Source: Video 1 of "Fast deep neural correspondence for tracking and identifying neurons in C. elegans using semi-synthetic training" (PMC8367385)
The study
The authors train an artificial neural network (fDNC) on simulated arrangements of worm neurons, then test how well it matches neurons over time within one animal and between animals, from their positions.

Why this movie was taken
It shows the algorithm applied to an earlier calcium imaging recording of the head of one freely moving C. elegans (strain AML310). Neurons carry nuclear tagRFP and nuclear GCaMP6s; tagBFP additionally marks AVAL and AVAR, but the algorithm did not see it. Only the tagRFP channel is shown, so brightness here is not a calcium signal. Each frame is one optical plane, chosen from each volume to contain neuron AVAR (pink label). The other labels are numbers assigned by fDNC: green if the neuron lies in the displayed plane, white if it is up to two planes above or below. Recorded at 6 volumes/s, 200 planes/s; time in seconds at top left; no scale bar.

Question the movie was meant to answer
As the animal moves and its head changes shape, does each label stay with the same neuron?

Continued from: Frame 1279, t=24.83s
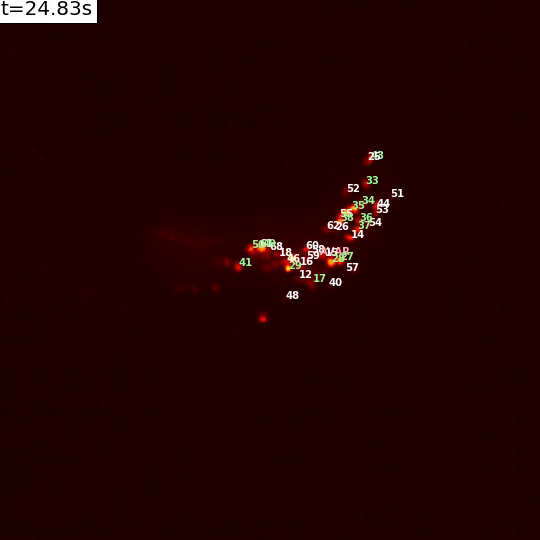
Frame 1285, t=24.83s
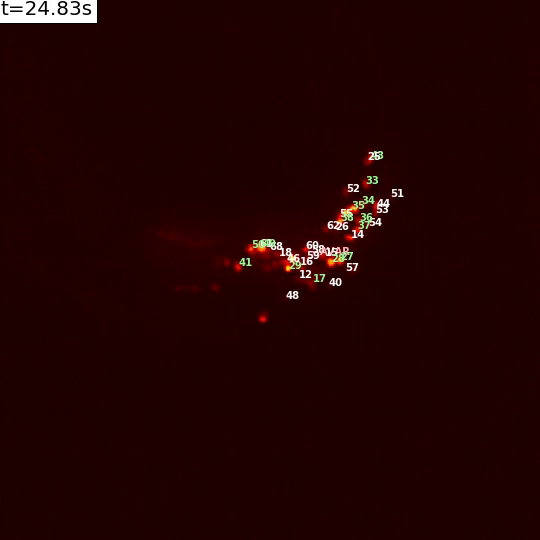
The worm has not been observed any further: the clock stays at 24.83 s, and every nucleus, focal difference and label is unchanged, so this is the same volume repeated. The unchanged head bend therefore does not show that muscle is still holding tension, and the unchanged labels are not a new test of fDNC.

The final volume still shows both outcomes of the test. Isolated cells such as 28, 33, 40 and 44 keep plausible identities in a bent head, while the nucleus probably belonging to 30 is sharp and bright but unlabelled. Several fainter nuclei beyond 41 are unlabelled too.

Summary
The worm's body-wall muscles bend the head and sweep it around, carrying the head ganglia with it. The tagRFP nuclei shift within soft tissue but mostly keep their neighbours. The head narrows at 25/43, and the trunk follows as a broad dim band beyond 32. The head is bent away from neuron 30's side at 16.67 s, straightens by 17.50 s and curves towards 30 around 17.83 s. It then swings with little change of shape until 18.50 s. By 19.00 s that curve is gone, and by 19.83 s the head is bent away from 30 again, to about 135°. It holds roughly that bend through a reversed swing of about 115–120° by 20.67 s. It is nearly straight at 21.50 s, curves only slightly towards 30 by 22.33 s, then whips round and refolds away from 30 by 23.33 s. The swing slows and stops between 23.67 and 24.50 s, a stretch the movie skips. Local muscle shortening and relaxation probably produce the bends, and contraction further along the body the swings. tagRFP shows neither muscle nor neuronal activity, so neither AVAR's state nor a behavioural command can be read here.

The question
The movie answers this partly. Neurons such as 33 and 44, and usually 28, keep their labels through bends and reversals (compare 18.50, 19.67, 22.67 and 24.83 s). Labels do not always stay, however. In the crowded file, 31/19/18 slip and recover between 17.50 and 18.00 s although the nuclei keep their order. Label 41 repeatedly slips one nucleus outward and returns (19.17, 20.00, 20.33, 22.83, 23.17 s). Label 28 leaves its bright nucleus for one volume at 22.00 s and again at 23.50 s. Neuron 45 becomes 57 at 19.50–19.67 s and again by 24.83 s. Neuron 30 is visible but unlabelled at 19.67, 22.67 and 24.83 s. Errors often recover, so they do not simply accumulate; this fits a method that compares each volume with a reference (PMC9584436). With one plane shown and no independent identities, an accuracy cannot be given here; an independent comparison lists about 79% for fDNC on another recording of a moving worm (PMC11142724).

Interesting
1. The head bends deeply away from 30's side three times but only slightly towards it. Other recordings from this strain image the worm from one side, with planes running from its left to its right (PMC8439659), so this could be a dorsoventral bias. In freely crawling worms the deepest turns are ventral (PMC5030097), so part of a turn is one possibility. I am moderately sure of the asymmetry here, but not of its cause, because roll could contribute. Longer recordings with identified dorsal and ventral landmarks, plus head-muscle calcium imaging, would test it.

2. The head holds its curvature while being swept around (19.83–20.67 s), so head bending and whole-head swinging may be driven separately. I am fairly confident of the movement, less so of its drive. Imaging whole-body posture together with head and body muscle calcium would test this, as would silencing head motor neurons such as SMD or RMD.

3. Spans on the inner side of a bend change by up to nearly a fifth, while those to 30 change by only a few percent (21.50, 23.33 s). Strain may be uneven across the ganglia, with 30 near a line of little length change. Following the same nucleus through label slips gives the same result, but tilt also affects these distances, so confidence is low to moderate. Three-dimensional tracking with independently marked neurons would test it.

